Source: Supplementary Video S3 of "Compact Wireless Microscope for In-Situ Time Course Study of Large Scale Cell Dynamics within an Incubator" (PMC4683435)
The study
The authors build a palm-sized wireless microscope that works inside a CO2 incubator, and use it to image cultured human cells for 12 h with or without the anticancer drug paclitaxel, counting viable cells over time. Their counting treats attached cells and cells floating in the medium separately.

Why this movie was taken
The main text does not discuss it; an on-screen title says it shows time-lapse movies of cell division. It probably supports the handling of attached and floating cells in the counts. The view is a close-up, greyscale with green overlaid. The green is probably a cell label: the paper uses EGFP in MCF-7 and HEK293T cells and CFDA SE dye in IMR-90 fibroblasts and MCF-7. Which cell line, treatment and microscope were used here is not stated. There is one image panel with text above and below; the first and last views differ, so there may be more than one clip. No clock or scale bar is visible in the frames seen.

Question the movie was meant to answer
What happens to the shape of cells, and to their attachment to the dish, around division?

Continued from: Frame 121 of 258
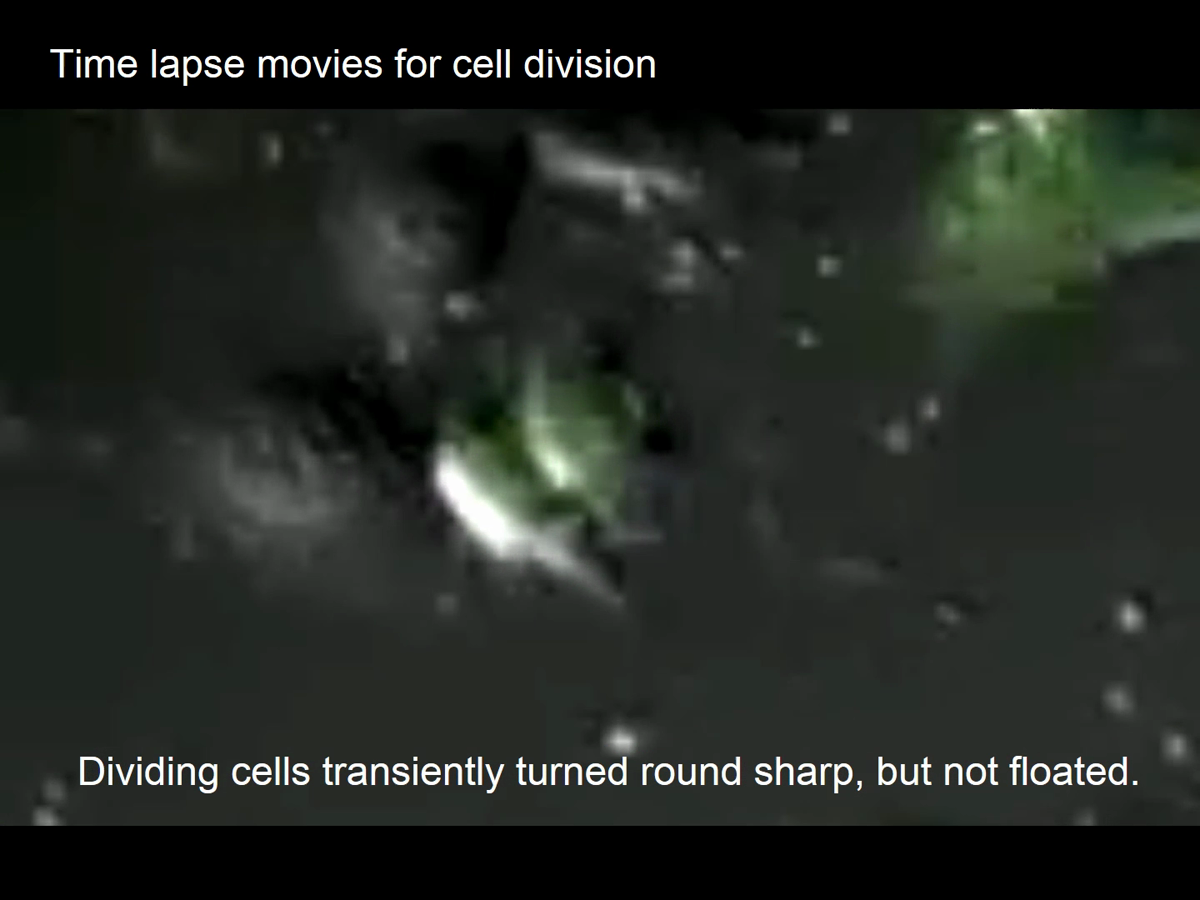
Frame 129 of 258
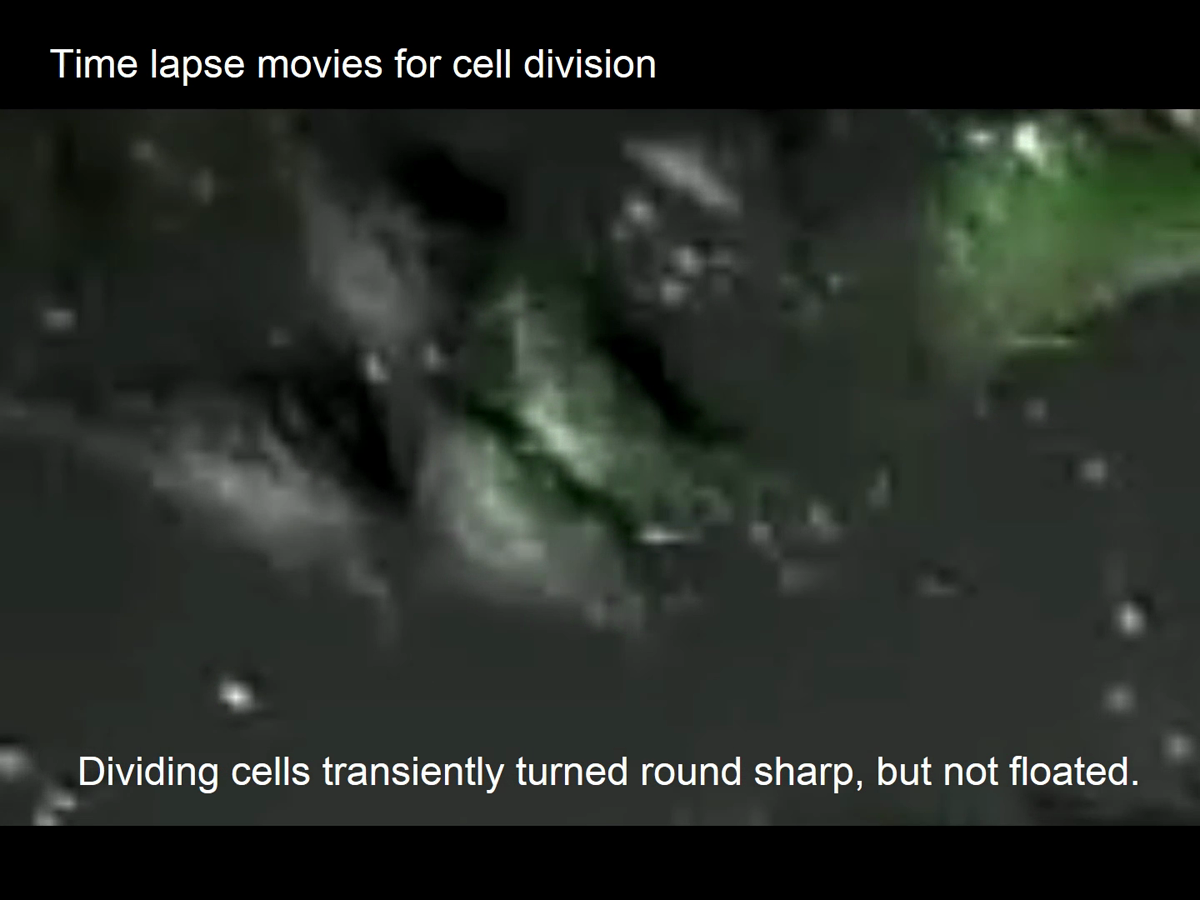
Both daughters are now flattening and regaining an elongated, adherent shape. Most of this happens in the first half of the interval and then nearly pauses. The fan-side daughter's brilliant face dims first, then gives way to a broad, soft-edged body, as expected when a tall dome sinks onto the dish, and the thin process seen at frame 121 merges into its widened end. The sister lengthens at both ends along the cleft, and its far end becomes beaded, which could be a ruffling margin or loose particles lying beside it. With mitotic kinase activity falling, Rac-driven actin is probably pushing the margins out while new integrin adhesions hold them. The label looks paler and more even, which suits cytoplasm spread thinner rather than label loss.

A narrow dark groove still separates the daughters, so they remain distinct, although a fine bridge could persist. Neither has floated off, so rounding was reversible.

The grey fan draws out into a long, tapered neighbouring cell, so it was at least partly a whole cell body rather than only a lamellipodium.

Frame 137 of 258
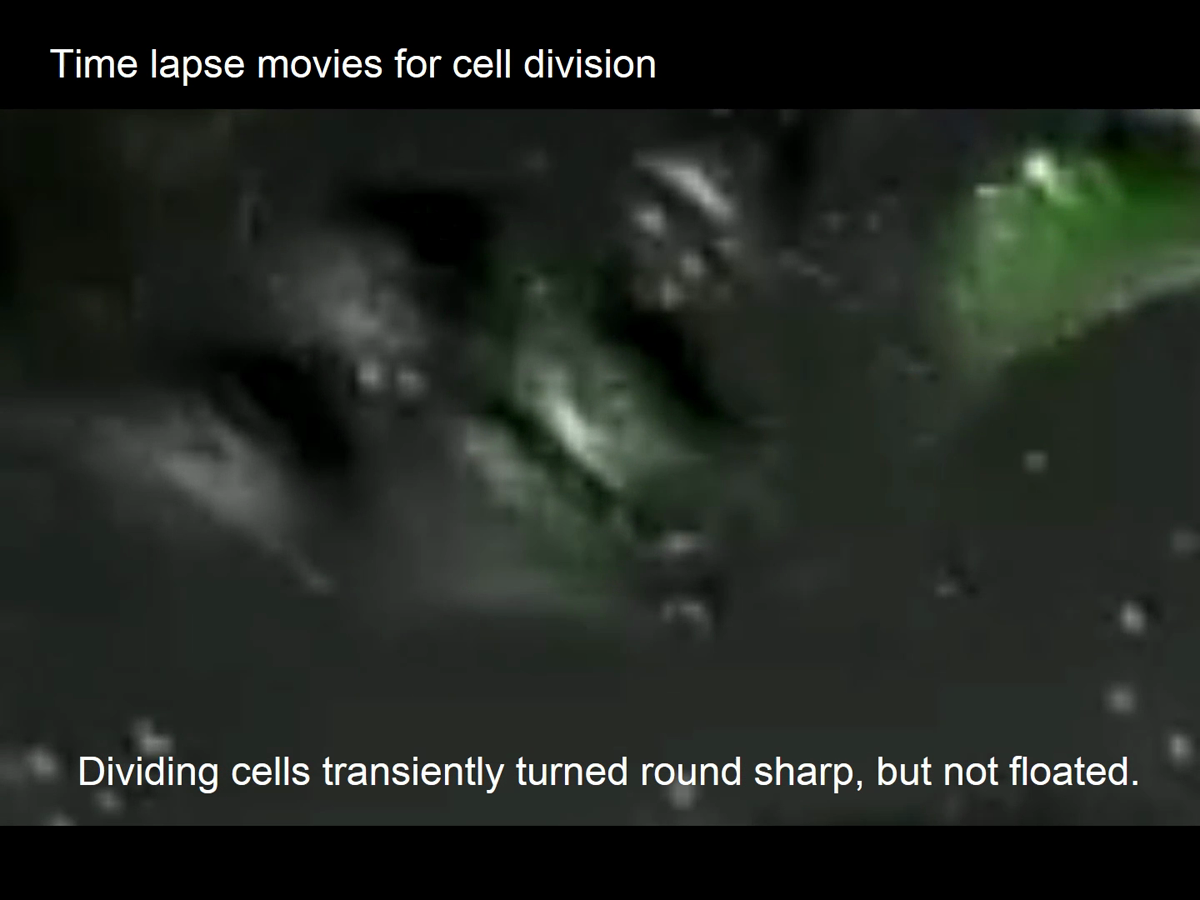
The fan-side daughter is now spreading widely, probably through a thin lamella. Its lit body dims in the first steps and shrinks to a narrow strip beside the cleft, while a faint sheet widens away from its sister toward the left neighbour; after that, little changes. Rac-driven branched actin would extend such a sheet and new integrin adhesions would hold it, with little label because it contains little cytoplasm. The sheet could partly belong to the neighbour, whose edge is unclear.

The sister respreads no further. Its lit face becomes brighter and more compact along the cleft, perhaps from contraction or a thicker nuclear region, but it keeps its place. The beads at its far end disperse, so they were probably mostly loose particles. The groove persists, so the daughters stay distinct, though a bridge cannot be excluded.

The left neighbour draws its tip away and the upper one shortens, probably by crawling, leaving room beside the daughters.

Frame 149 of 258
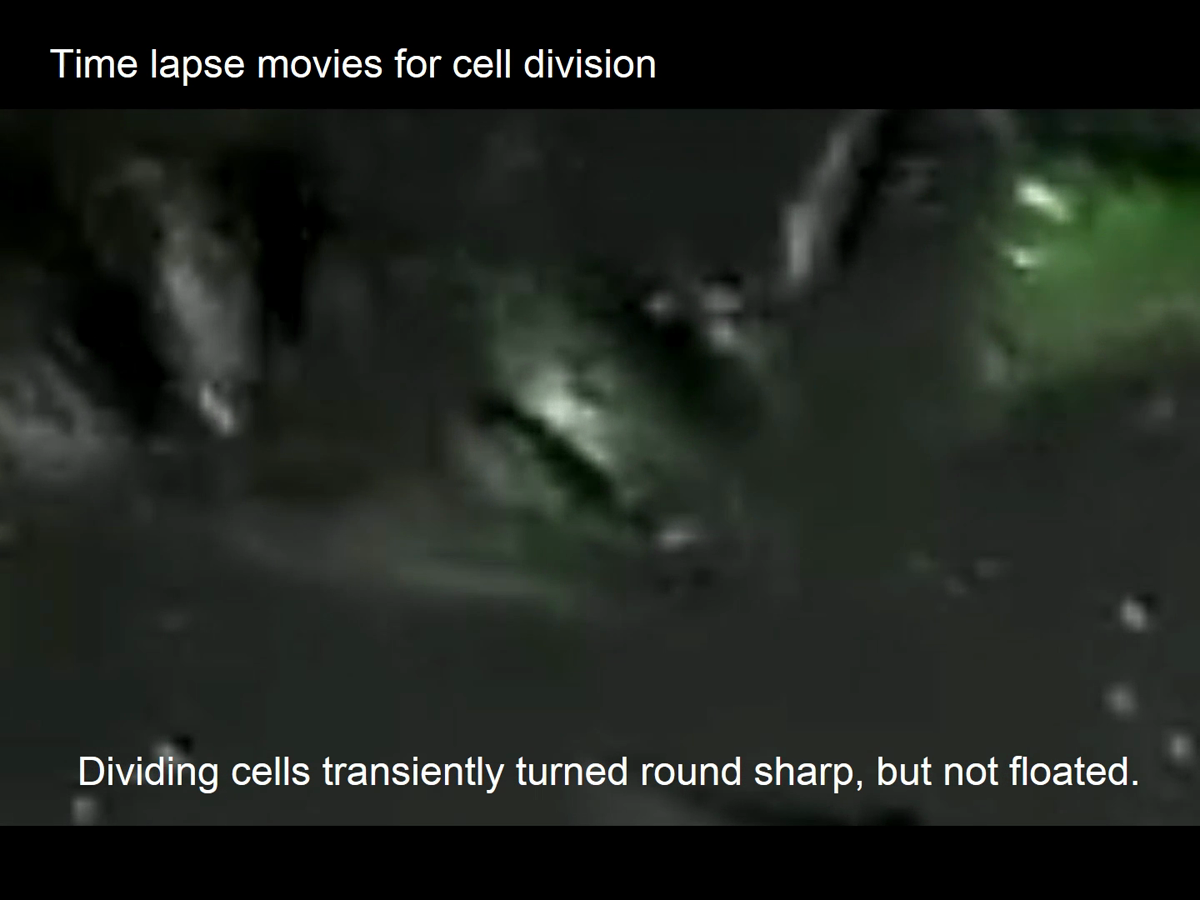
The fan-side daughter keeps spreading into freed space. Its faint sheet extends well past the spot where the left neighbour's tail had been, mostly in a quick step early in the interval, and then holds with a smoother, sharper lower margin. Branched actin probably drove the advance, with new adhesions steadying the edge. Because the sheet grows as the neighbour withdraws, it more likely belongs to the daughter, easing the doubt at frame 137.

The sister changes little. Its lit face shortens into a compact patch, so it probably remains thick around the nucleus. The groove is still clear, and the pair stays anchored; a fine bridge remains possible.

The left neighbour reels in its tail and moves off, while the cell above it narrows from a broad patch into a spindle and then lengthens at its upper end. The upper neighbour becomes a thin upright band. These shifts suit crawling and reorientation, perhaps with contact repulsion. Neither rounds nor divides.

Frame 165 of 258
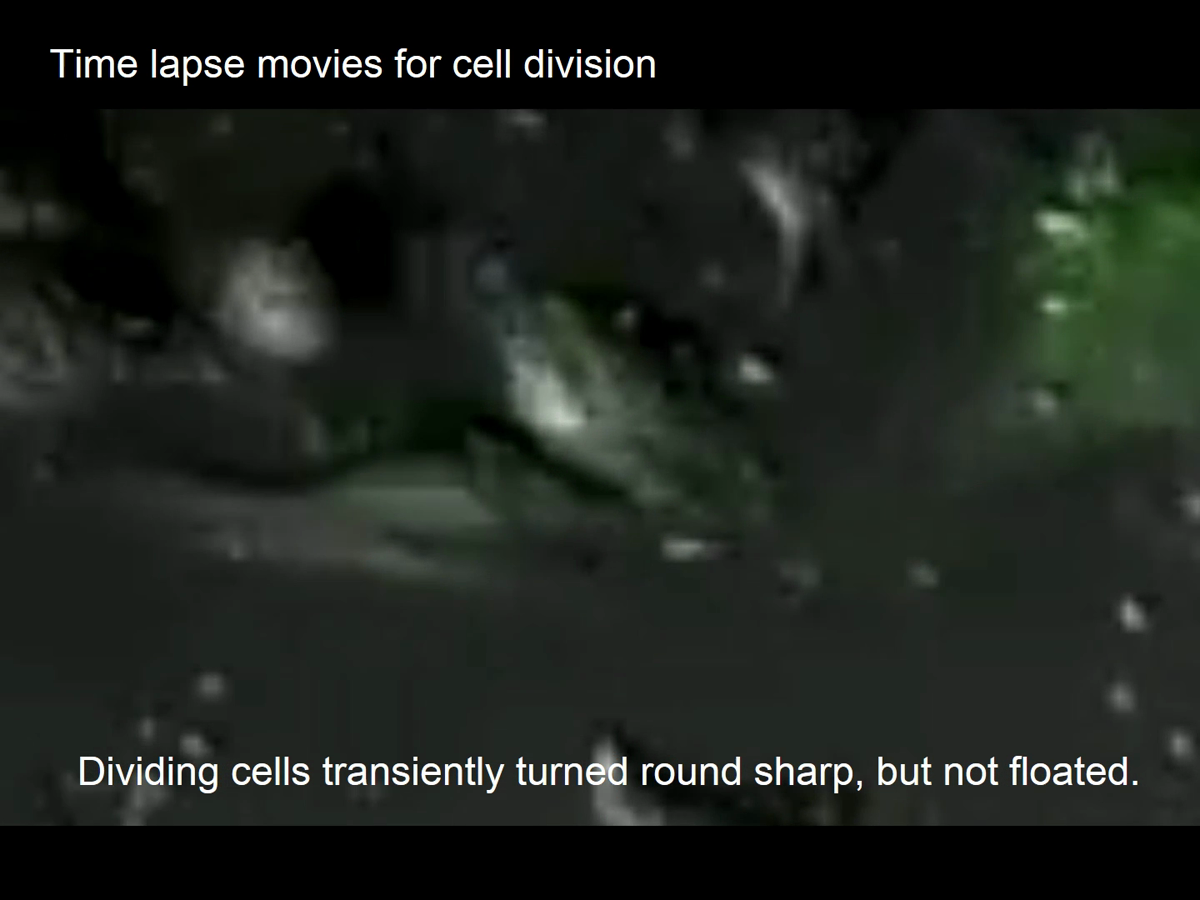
The fan-side daughter is turning its broad sheet into a long, polarised extension. Its upper margin sharpens from about midway, and in the last step a smooth, labelled wedge appears at the base of the sheet and tapers away from the sister. Cytoplasm is probably flowing into the lamella as actomyosin tension between adhesions straightens its edge. The label supports frame 149's view that the sheet is the daughter's own, although some of it spills past the edge.

The sister lengthens again, more gradually: its compact lit face becomes a streak along the cleft, with a fine point at its upper end by the last step. Both daughters are therefore regaining adherent shapes, still anchored and separated by the groove.

The spindle-shaped cell to the left shortens early, dims and broadens briefly, then becomes a compact, bright oval. This could be mitotic rounding or retraction during crawling; no furrow is visible. The upper neighbour withdraws its lower end, then settles into a hooked, tapered shape, suggesting reorientation.

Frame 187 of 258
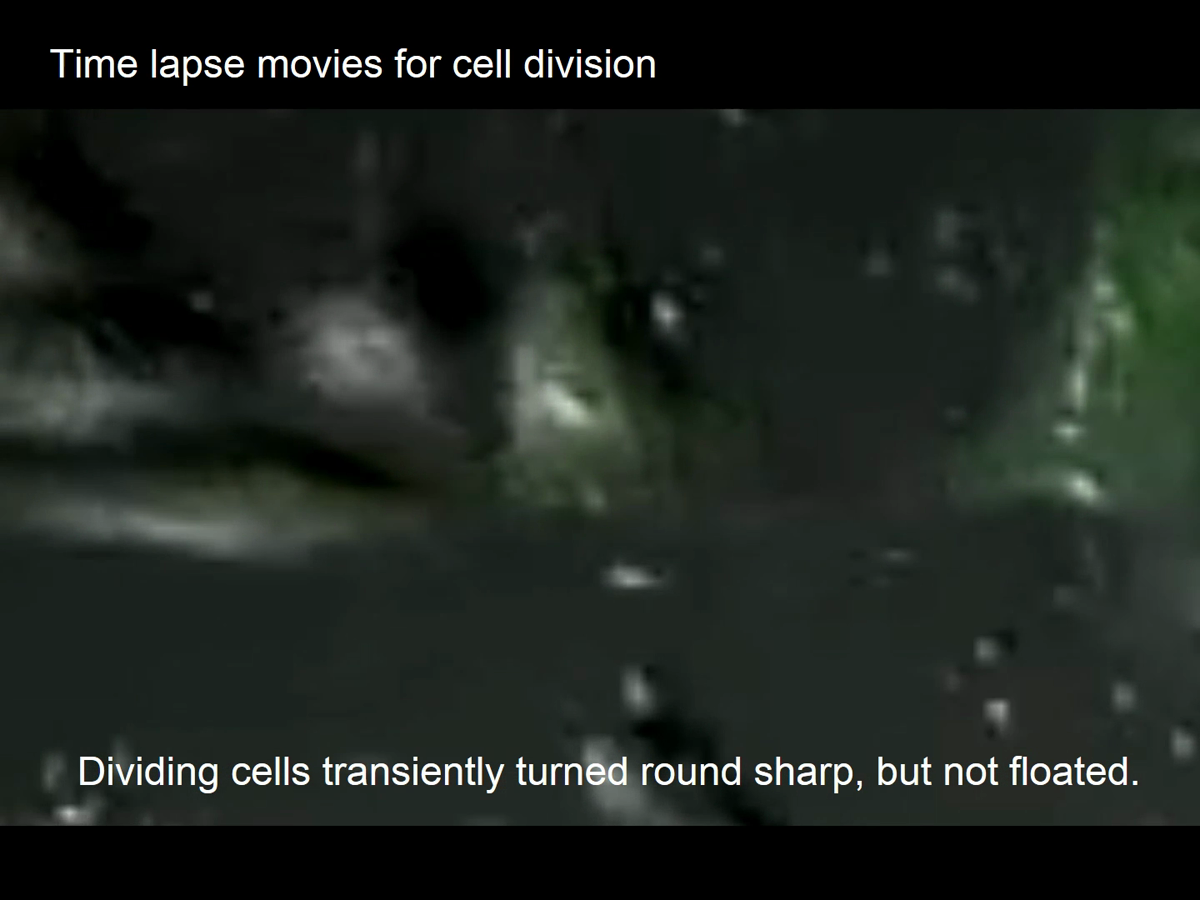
The daughters are now separating by migration, so they are behaving as independent, adherent cells. The fan-side daughter gradually carries its label away from its sister into the extension it built earlier. Its outer margin brightens into a long ridge from about midway, and a tapered rear trails toward the sister. Protrusion at the front, with myosin II drawing the body forward between new adhesions, would explain this. The narrow groove opens into a broad gap above the trailing rear, but a fine bridge could still lie at the base.

The sister pulls in its slanted lower extension and swings upright, forming a compact, broad-based cone by the second half. This is probably contractile reorientation; it stays on the dish.

The labelled cell across the gap straightens its margin and extends a foot toward them, probably a lamella, while the upper neighbour leaves the view. The oval neighbour advances toward the daughters, briefly trails a tail and shows no furrow, so crawling now explains its compact shape better than mitosis.

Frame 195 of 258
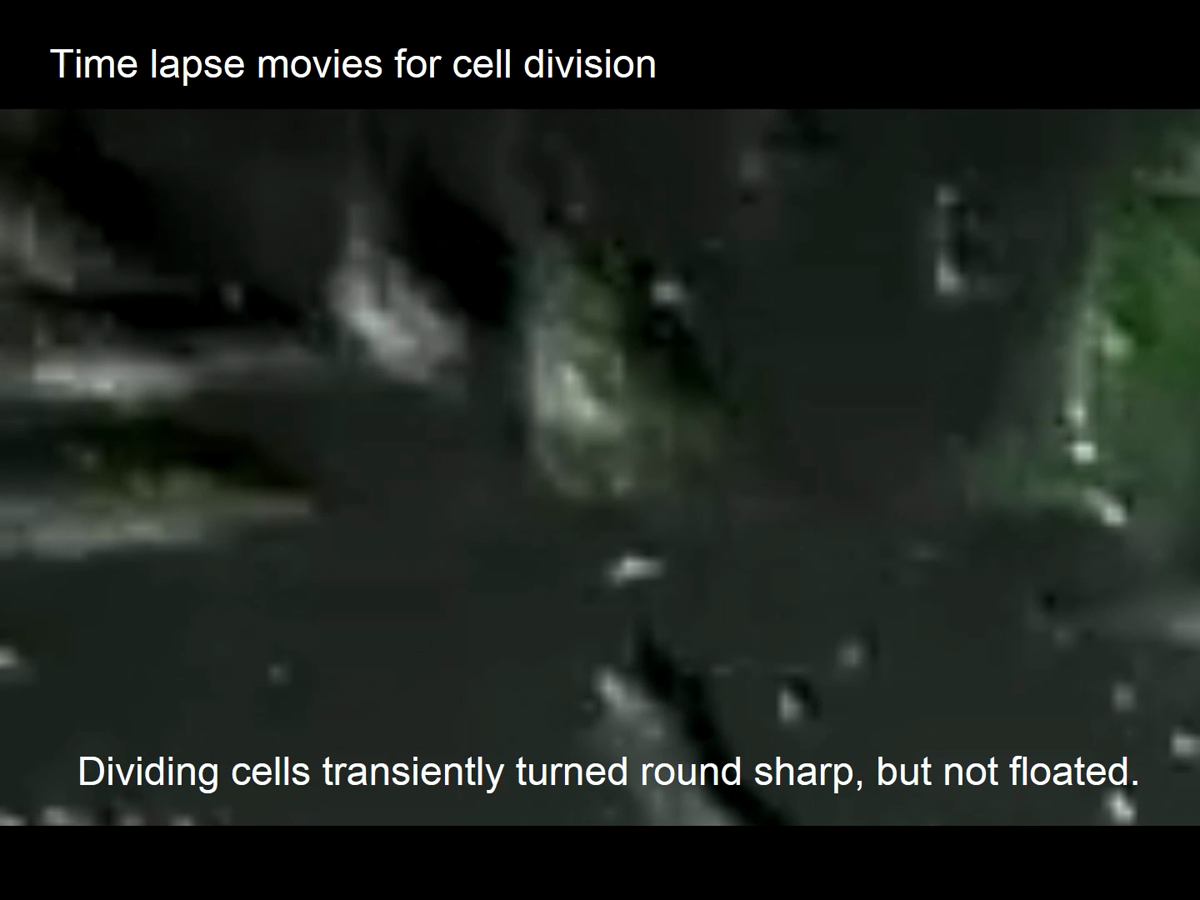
The daughters have now visibly parted, because the fan-side daughter has released its trailing rear and crawled further away. The tail still reaches toward the sister's base at first, then fades and shortens, and over the last steps it withdraws to a sharp tip with bare dish between the two cells. A lag followed by withdrawal fits rear adhesions giving way under myosin II tension while the front holds. The possible basal bridge from frame 187 is no longer seen, so abscission is probably complete, though a thread below resolution could remain and the moment of severing is not shown.

The sister stays attached. It narrows on the side facing the departing daughter and lengthens upward, while faint label persists on its opposite flank, suggesting it is repolarising rather than being dragged along.

The oval neighbour tightens, then draws out into a tapered spindle with an upright process, further supporting crawling over mitosis. The cell to its left extends a thin process toward it.

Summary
An adherent human cell gave up most of its grip to divide, then rebuilt it in two daughters. There is no clock, so times are frame numbers; each new image is held for about two frames, and from frame 195 to the end one image is frozen. The spread cell's thick middle shortened by about a fifth by frame 19, then kept nearly the same length until frame 81 while its arms thinned. Rounding came abruptly between frames 83 and 97. A cleft appeared at frame 102 and separated two domed bodies by frame 104, consistent with cytokinesis. From frame 108 the daughters respread unevenly, and both were flat and elongated by frame 129. One then built a broad sheet, polarised (frames 137–165) and crawled away, its tail withdrawing by frame 195.

In other cells, adhesions shrink in G2 while CDK1 is inhibited [PMC6122981], and active CDK1–cyclin B1 dismantles the rest at mitotic entry [PMC9106588]. RhoA-driven actomyosin rounds the body and cuts the furrow, and falling Cdk1 activity permits respreading, probably with Rac-driven protrusion. That machinery probably acts here, but none of these molecules was labelled. Neighbours crawled throughout, with no confirmed division.

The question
Around division, the cell changes from long and flat to compact and tall, splits, and regains spread, elongated shapes as two cells. It creeps by a fraction of its own length while rounded but never floats off. The movie answers this clearly for one cell and only partly as a general rule. Frames 1, 81, 97, 102–104, 129 and 195 show the sequence. The outline stayed somewhat angular, so "round" is approximate. Remaining attachment is inferred from position and faint strands, since adhesions were unlabelled; without chromosome or spindle markers, mitotic stages are also inferred. One cell cannot exclude others detaching, especially under paclitaxel, which prolongs mitotic arrest; treatment here is unknown.

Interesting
First, the body held its length for some thirty images while its arms wasted, then its labelled span dropped by about a quarter in a single image, from one side (frames 81–83). Adhesions may weaken gradually in G2 before tension breaks the rest together. I am moderately sure of the pattern, less of the cause. Paxillin and cyclin B1 reporters, with ROCK inhibition, would test it.

Second, the daughters separated at roughly 40 degrees to the mother's long axis and respread beside her old outline (compare frames 1, 104 and 129). Many cells divide along that axis and respread within the old footprint, guided by retraction fibres; cells that break those fibres do neither reliably [PMC7614879]. Here the rounded body had already tilted by frame 87, so uneven loss of tethers may have turned it. Confidence is low because of the single case and probably oblique lighting. Tubulin and histone labels on micropatterned adhesive would test this.

Third, the daughters behaved differently: the sister flattened first, yet the other made the larger sheet as a neighbour withdrew (frames 108–195). Free space may direct respreading and departure, or the daughters may inherit unequal adhesion or cortex. The asymmetry is fairly certain, the cause a guess. Comparing isolated with crowded divisions, or ablating neighbours, would test it.

